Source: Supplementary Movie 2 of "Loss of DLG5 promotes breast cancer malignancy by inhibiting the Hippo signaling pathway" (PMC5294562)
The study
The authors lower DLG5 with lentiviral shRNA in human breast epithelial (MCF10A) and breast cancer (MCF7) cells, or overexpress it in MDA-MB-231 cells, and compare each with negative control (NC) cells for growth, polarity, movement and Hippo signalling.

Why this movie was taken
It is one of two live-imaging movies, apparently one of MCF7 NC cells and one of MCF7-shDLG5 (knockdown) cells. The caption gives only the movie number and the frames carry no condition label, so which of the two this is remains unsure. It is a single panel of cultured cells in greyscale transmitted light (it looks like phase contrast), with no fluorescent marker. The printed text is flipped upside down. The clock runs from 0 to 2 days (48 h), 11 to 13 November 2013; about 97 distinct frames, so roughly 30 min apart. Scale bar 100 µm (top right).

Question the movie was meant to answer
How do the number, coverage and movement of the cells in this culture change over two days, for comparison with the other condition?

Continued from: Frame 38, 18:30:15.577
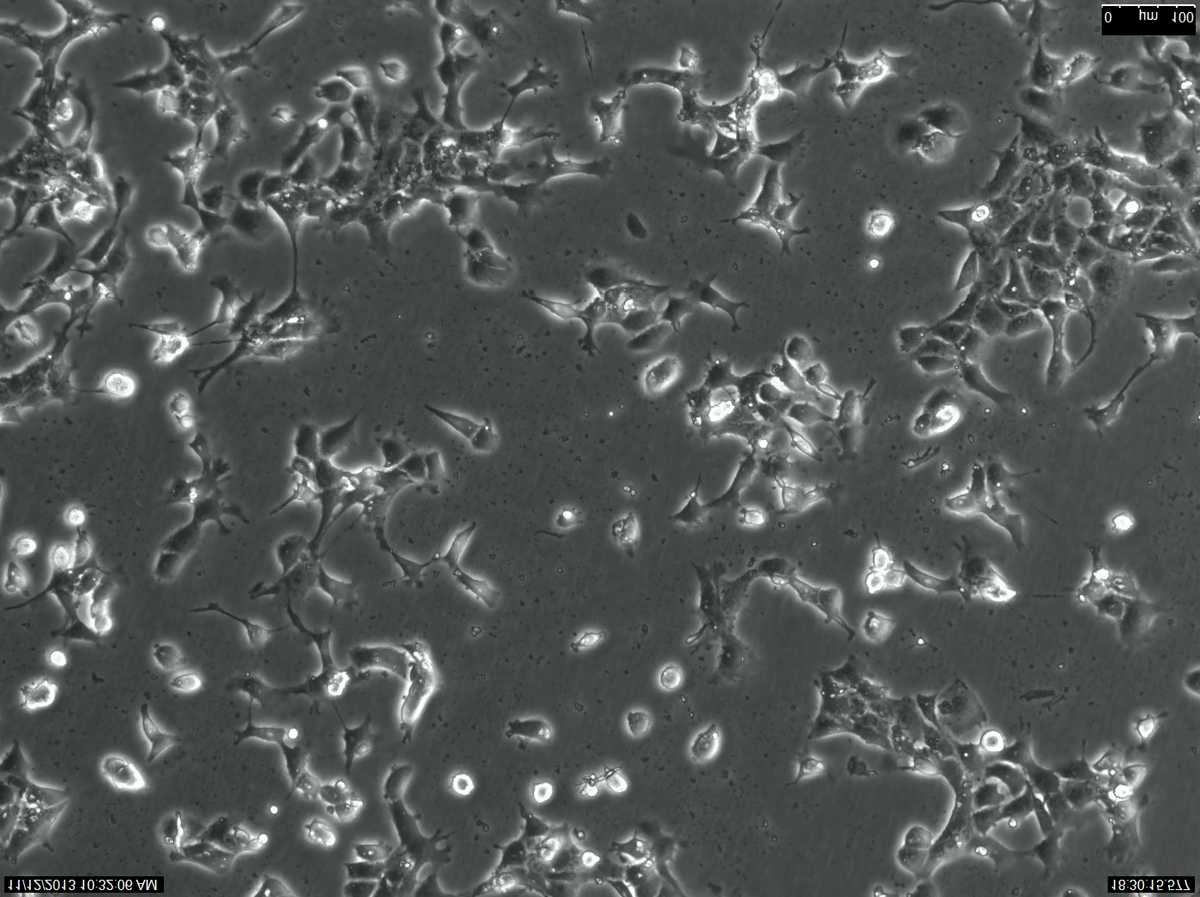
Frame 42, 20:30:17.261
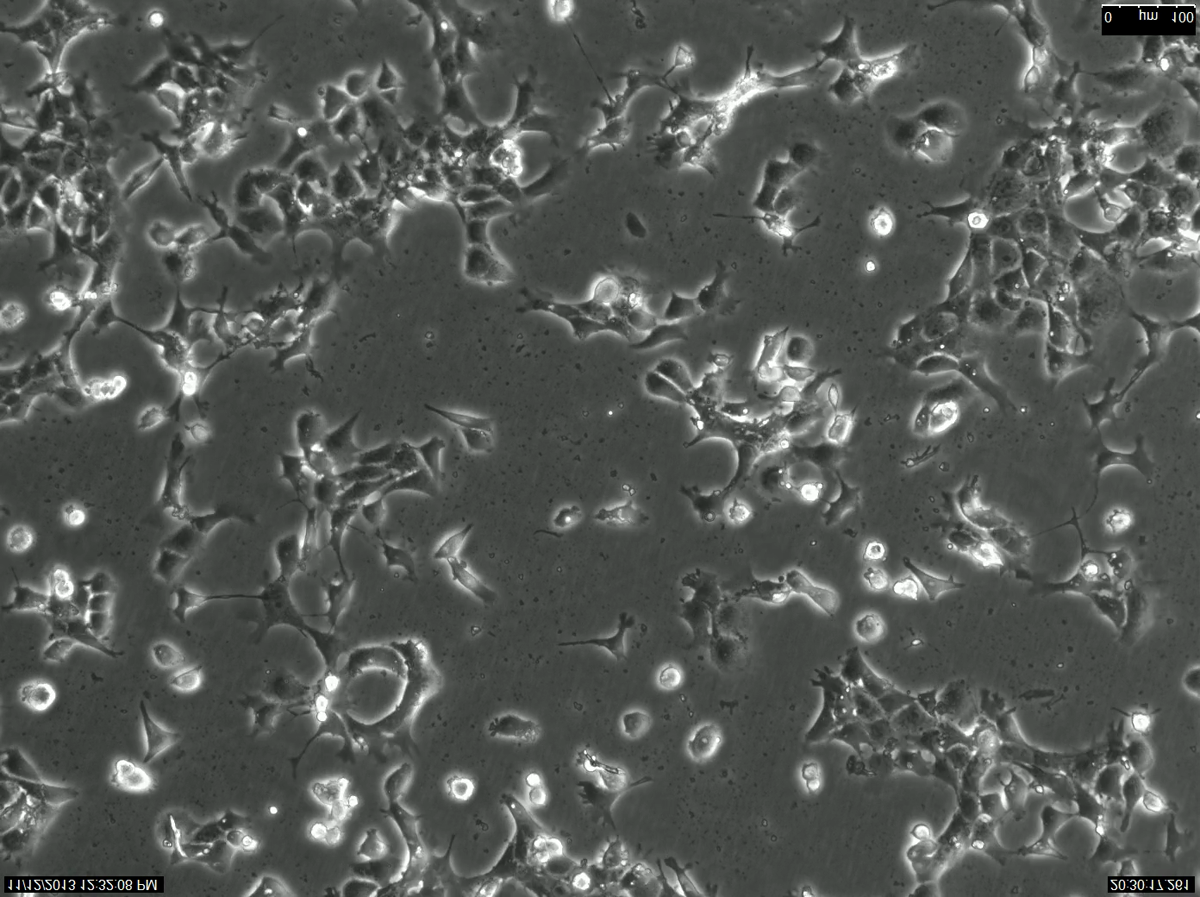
The upper-left islands reconnect along new routes while an old bridge fails, so the contraction seen earlier is again being offset by protrusion. The cluster hanging from the upper network keeps its long tether until about 20 h and loses it by 20.5 h. Meanwhile its star-shaped neighbour becomes linked both to it and to an arm from the left-edge island. The concave edges between these anchors suggest a network held under actomyosin tension. Below, the hook-shaped group closes into a ring around bare dish as its ends meet. On the right, cells from the upper-right sheet form a nearly continuous, thin chain toward the cluster beneath.

Beside the central cluster, an isolated oval cell gives way to two adjoining cells that join it by 20 h, possibly a division. The rounded cell in the lower-right island is no longer evident, consistent with mitotic exit, but I cannot resolve daughters. Near the bottom left, an elongated group retracts into a bright, rounded clump, so some adhesion is still being lost. Protrusion wins narrowly overall: coverage gains about two percentage points, to 45%.

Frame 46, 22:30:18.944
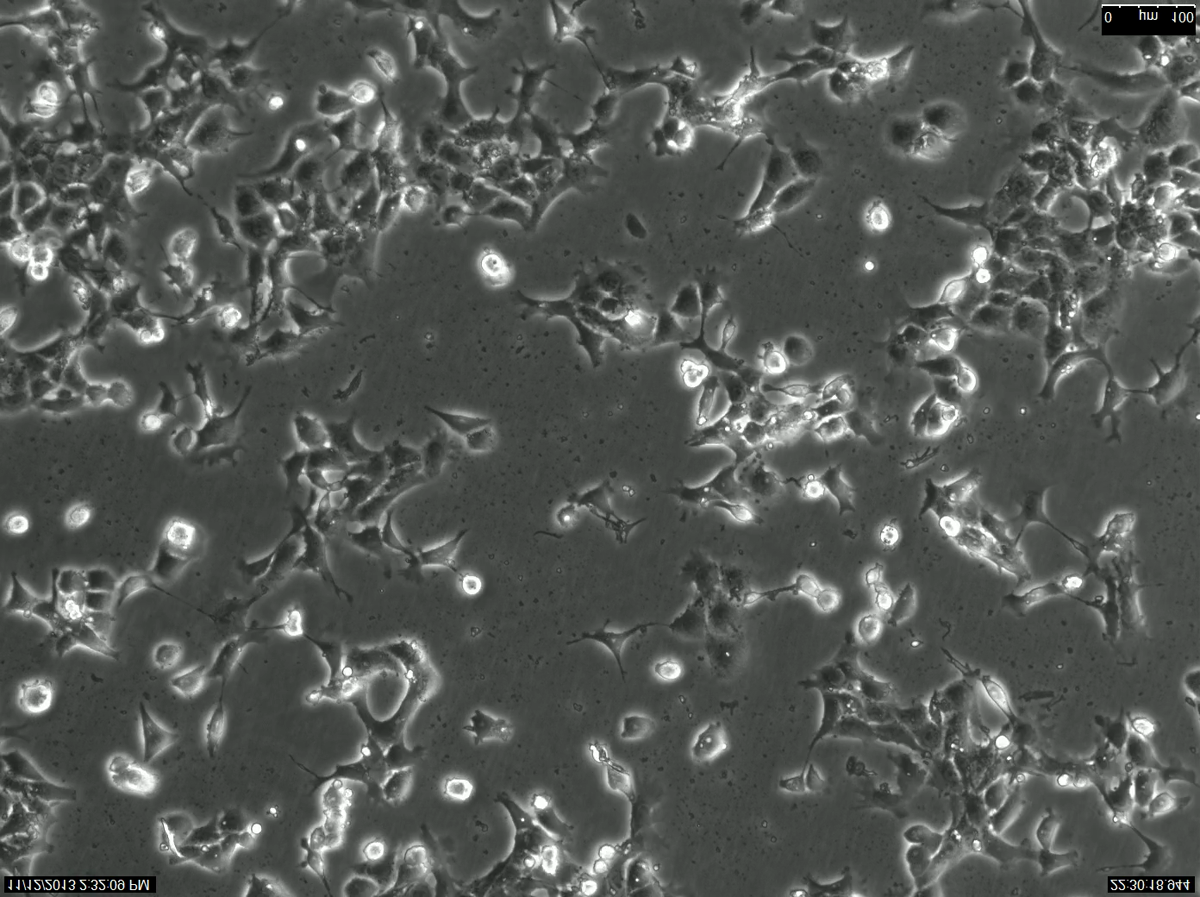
Cells are again trading contacts, and traction on a chain that a migrating cell helped to form seems to pull it apart. The thin chain from the upper-right sheet parts between about 21 and 21.5 h: its lower star-shaped cell moves down into the cluster beneath by 22 h and helps link it to the elongated group beside it, while the upper cells draw back toward the sheet. Within the sheet, cells narrow a bare gap, probably by protrusion and junctional tension.

In the centre, the small upper group bridges to the main cluster, and the star-shaped cell below gains a neighbour. The left-centre island loses its link to the ring but reaches the spindle-shaped pair, one of which rounds within the last half hour. Several cells at the sheet's lower-left edge round equally fast. These could be entering mitosis or losing adhesion. A rounded cell at the sheet's left edge becomes two by 21 h, but both remain small and bright at 22.5 h, so division is uncertain. Coverage keeps its slow rise, reaching about 47%.

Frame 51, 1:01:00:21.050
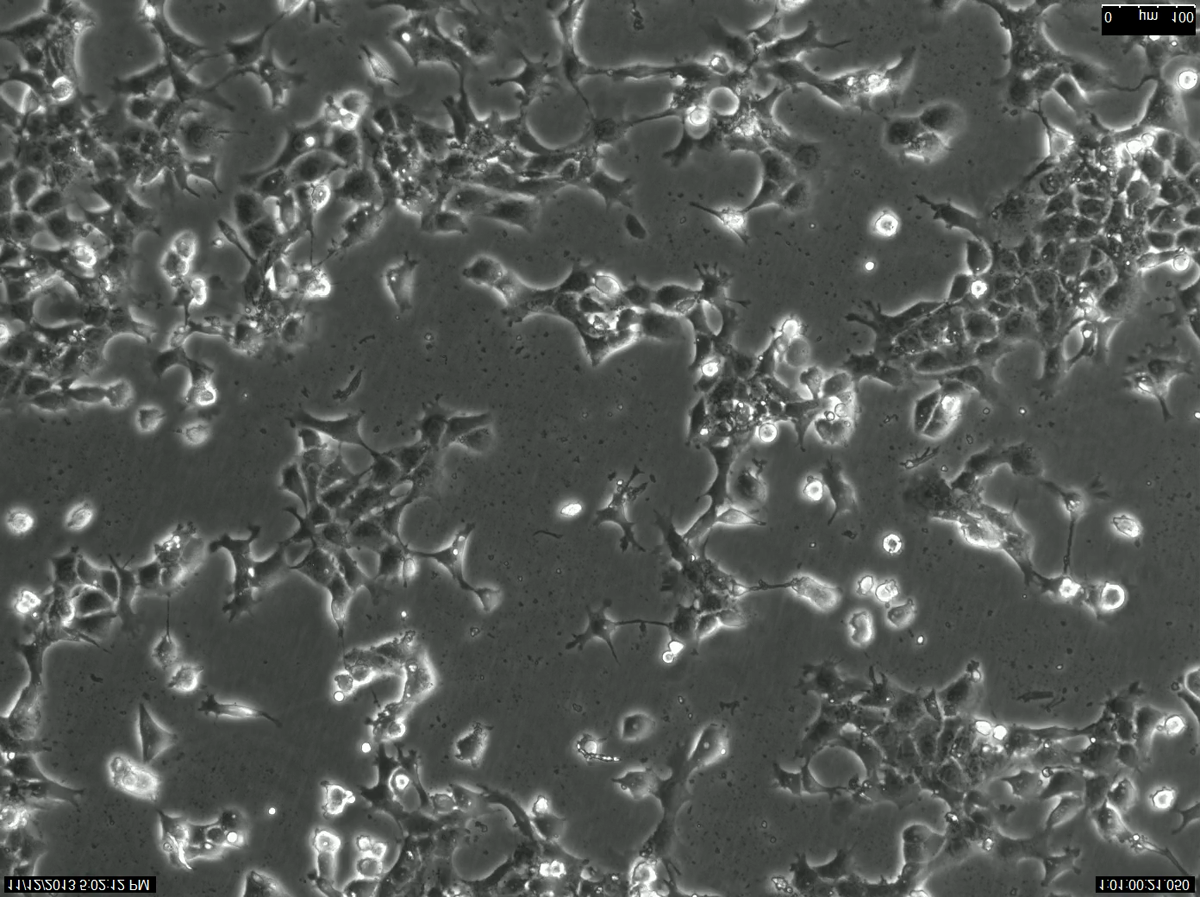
Consolidation has regained the lead, as the upper-right sheet closes its internal gap and advances toward the central cluster. Most of the round cells at its lower-left edge flatten into polygonal members by about 24 h, so detachment did not explain them; they were probably in mitosis or still settling into the sheet. Of the small pair at the sheet's left edge, one spreads while the other stays round, leaving its division unproven. From 23.5 h the central cluster and sheet bridge the gap, with thin links giving way to broader, closely apposed fronts. The cluster also extends down to the star-shaped group by 25 h, and an isolated round cell above it elongates and joins its upper group.

Above the central cluster, one cell is tightly round at 23.5–24 h, a doublet at 24.5 h and less compact by 25 h, timing that fits mitosis. Tension still acts elsewhere: the ring reopens into a hook. Coverage rises modestly, mainly through spreading and merging, with probable divisions contributing.

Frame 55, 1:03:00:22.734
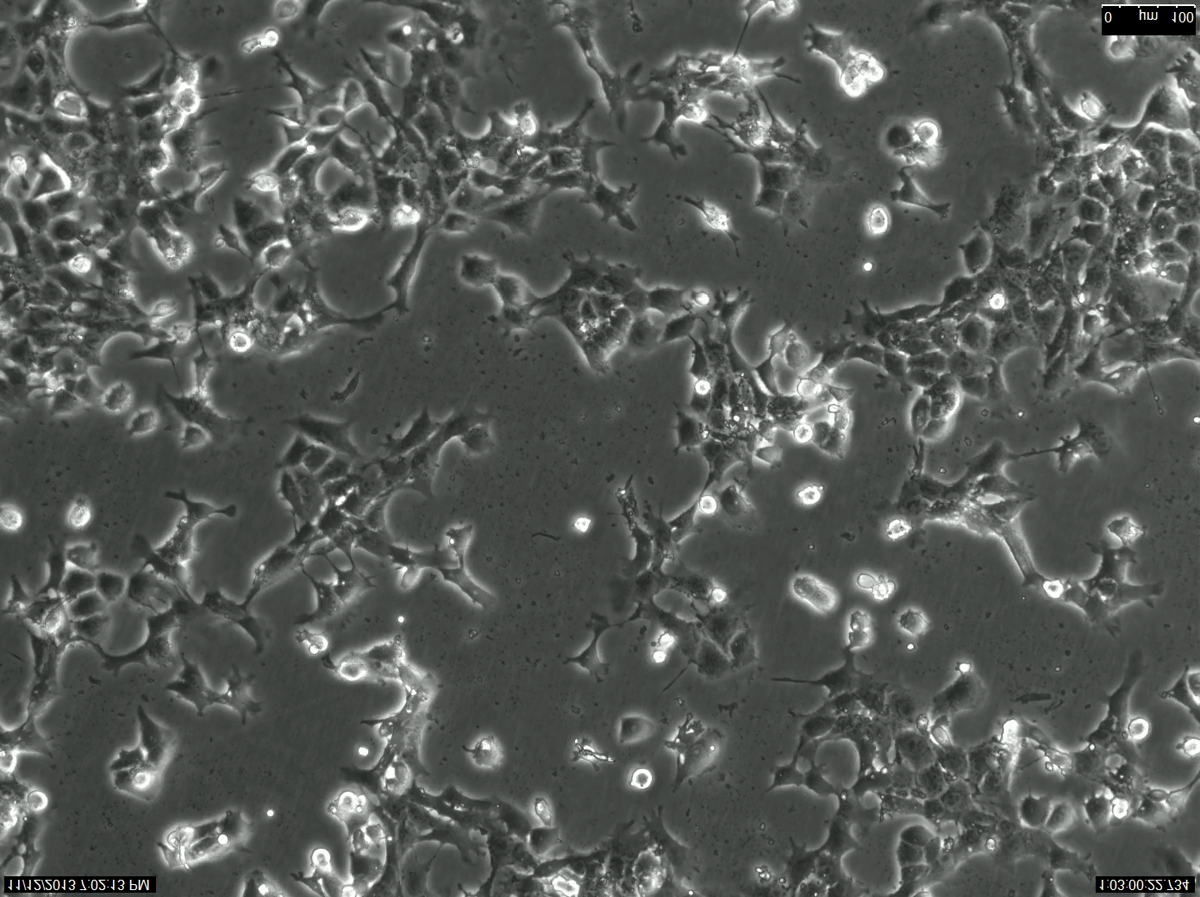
Cells are now both joining and leaving the upper-right sheet, so its edge remains motile even as its interior stays closely packed. A spindle-shaped cell at the upper-left margin moves out on a thin trailing process, breaks free between about 26 and 26.5 h and is next to the three-cell group by 27 h, as expected if protrusive traction overcame its remaining junction. At the lower edge, the oval pair becomes joined to the sheet. The bridge to the central cluster thins at about 26 h and re-forms from elongated cells by 26.5 h, so the broad fronts reported at 25 h were not yet stable.

At lower right, the bright pair flattens into a star-shaped group held by a stout strand. The upper-left network incorporates an isolated spindle cell and encloses bare dish, while the top-centre island loses its right arm, which probably retracts into the bright clump there. Below the star-shaped group under the central cluster, a cell that was one bright sphere at 24.5 h is a doublet at 25 h and a compact pair from about 26 h, probably after dividing, though neither member spreads. One of the three-cell group rounds abruptly at 27 h, possibly entering mitosis. Coverage edges up to about 53%.

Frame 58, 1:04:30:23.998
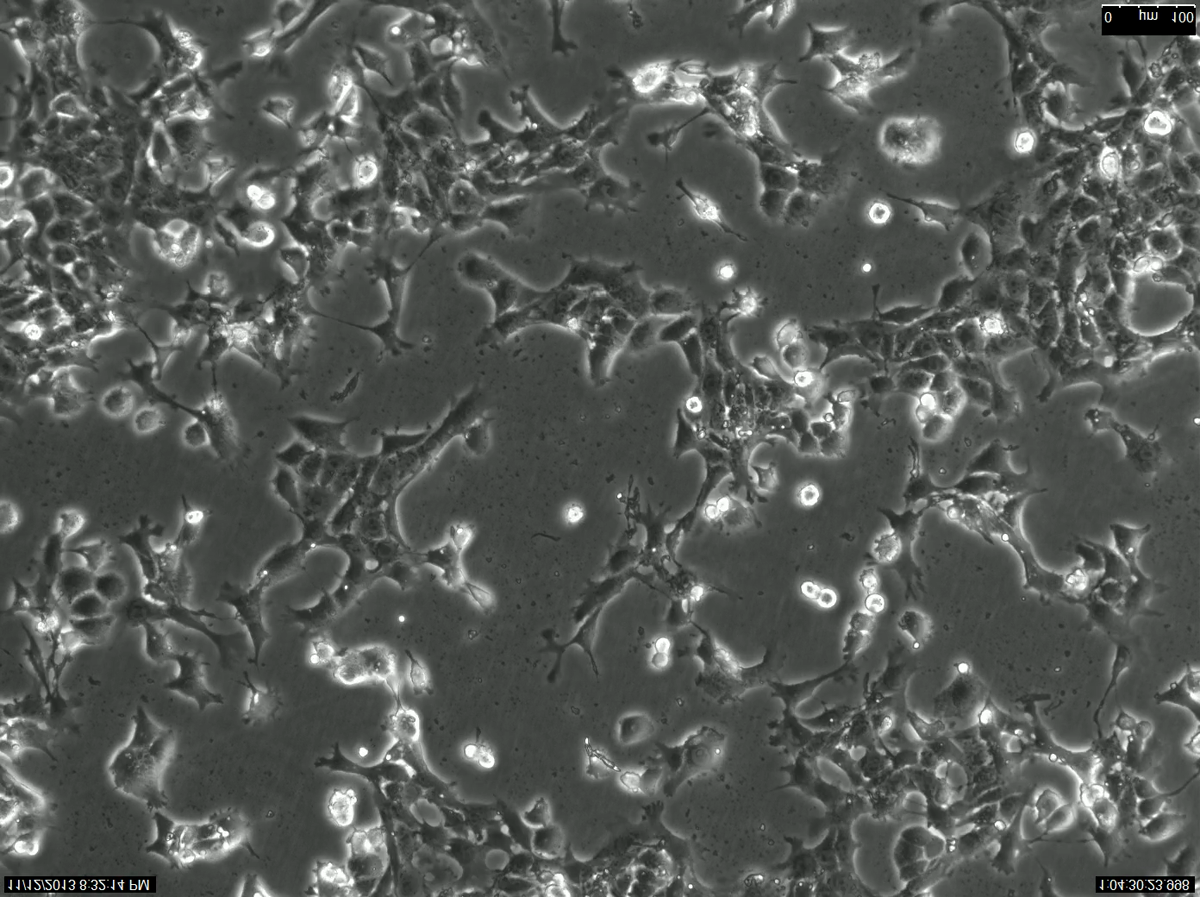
Cells are still exchanging contacts, and evidence for division is growing. Below the central cluster, an oval cell tightens by about 27.5 h and is an equal doublet at 28.5 h; near the bottom centre, a round cell becomes a doublet at 27.5 h and gives way to flatter cells by 28 h. Both fit mitosis, though only the second has respread. A rounded cell in the upper-left network also becomes a bright doublet, less securely a division.

The left-centre island fills its internal gaps to form a polygonal patch, probably through spreading and junctional tension. The star-shaped group below the central cluster stretches into long arms, one reaching the large lower-right island by 28.5 h. The spindle cell that left the upper-right sheet elongates back and rejoins it, so its departure was temporary.

My view that this sheet's interior stays packed was too strong: a bare gap opens within it by 27.5 h and persists. Below the sheet, the star-shaped cell's thin link breaks, and the upper-left arm narrows to fine tethers. Spreading outweighs these losses, taking coverage from about 53 to 56%.

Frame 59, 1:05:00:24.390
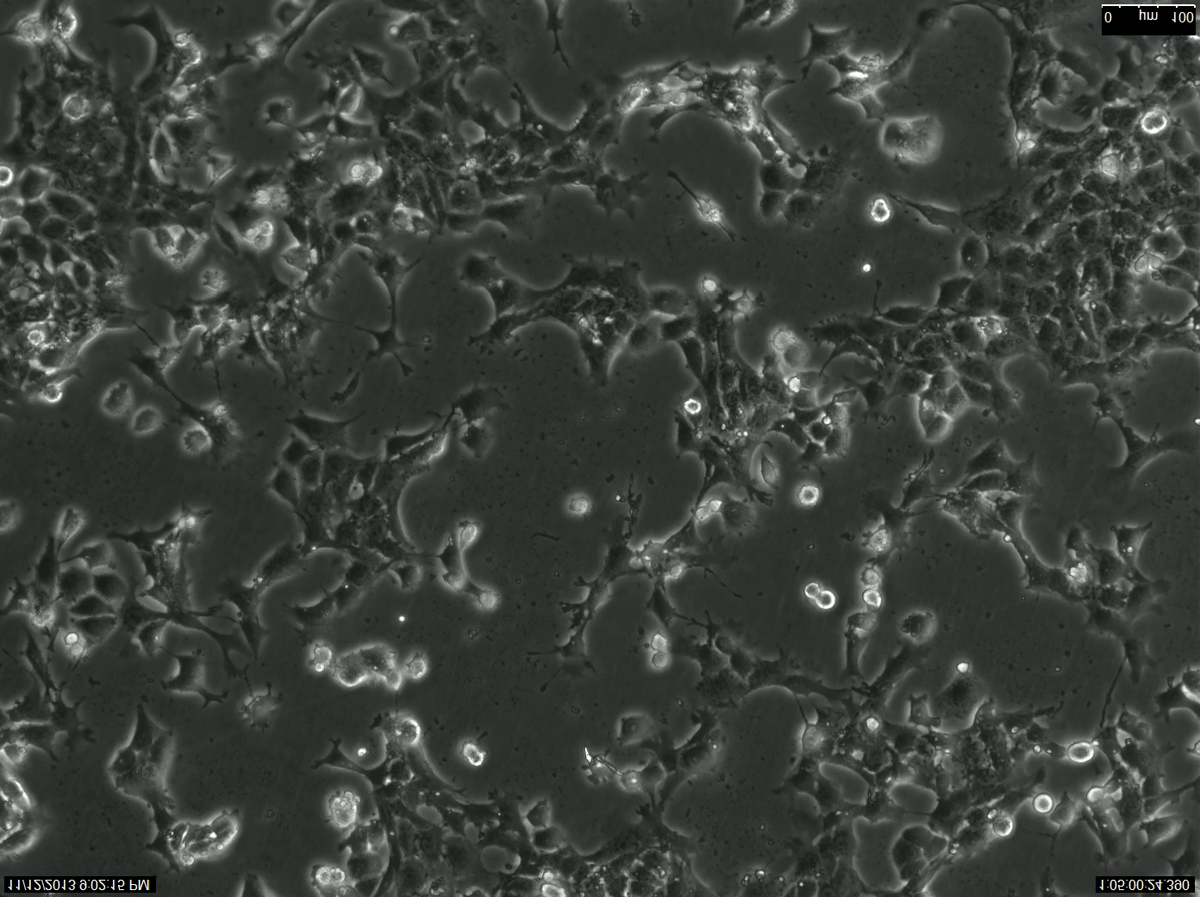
Cells are probably entering and leaving mitosis side by side while the islands keep exchanging contacts. At the right end of the large lower-right island, three cells now stand out as tight, phase-bright spheres, having been much less rounded half an hour ago. Such fast rounding in attached cells fits mitotic entry, though local loss of adhesion is possible. Conversely, bright round cells on the cluster hanging below the upper-right sheet have flattened into polygonal neighbours, consistent with respreading. The tight pair right of the central star-shaped group stays rounded, so its division is still unconfirmed.

Traction continues to reshape links. Cells along the lower-right island's upper-left arm spread into a broader band. The star-shaped cell below the upper-right sheet elongates and regains contact with it, so its separation was brief, and the sheet's internal gap narrows. Near the bottom left, a clump loses its bridge to the cord below and bunches up, probably through actomyosin contraction. Coverage barely changes.

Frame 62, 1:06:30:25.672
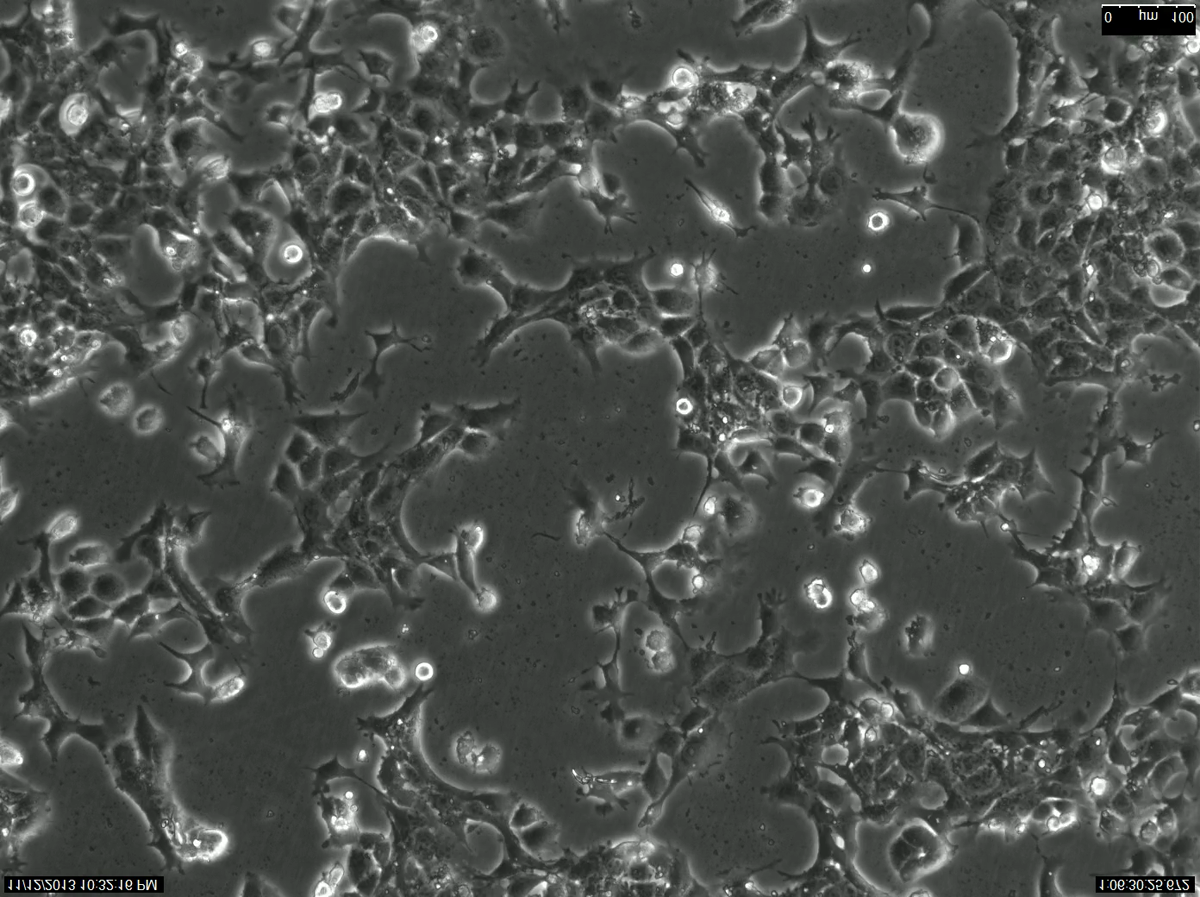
Traction is again moving cells between partners, while rounding in attached cells proves mostly brief. Star-shaped and elongated cells below the upper-right sheet line up into a chain that by 30.5 h reaches the group beneath, restoring a route that had failed. To its left, the cluster hanging from the sheet tightens into closely apposed polygonal cells, probably through junctional tension. Elsewhere contacts fail: the star-shaped cell below the upper-left network loses its tether within half an hour and stays isolated, and the central star-shaped group comes apart as its left arm detaches. Beside that group, an isolated round cell flattens into a branched one by about 30 h.

At the lower-right island's right end, most of the tight spheres have lost that form by 30.5 h, fitting mitotic exit, though I cannot match daughters. The tight pair right of the star-shaped group stays compact two hours after appearing, weakening the case for a division with prompt respreading. Coverage nevertheless continues upward, to about 60%, so lost links are outweighed by spreading elsewhere.

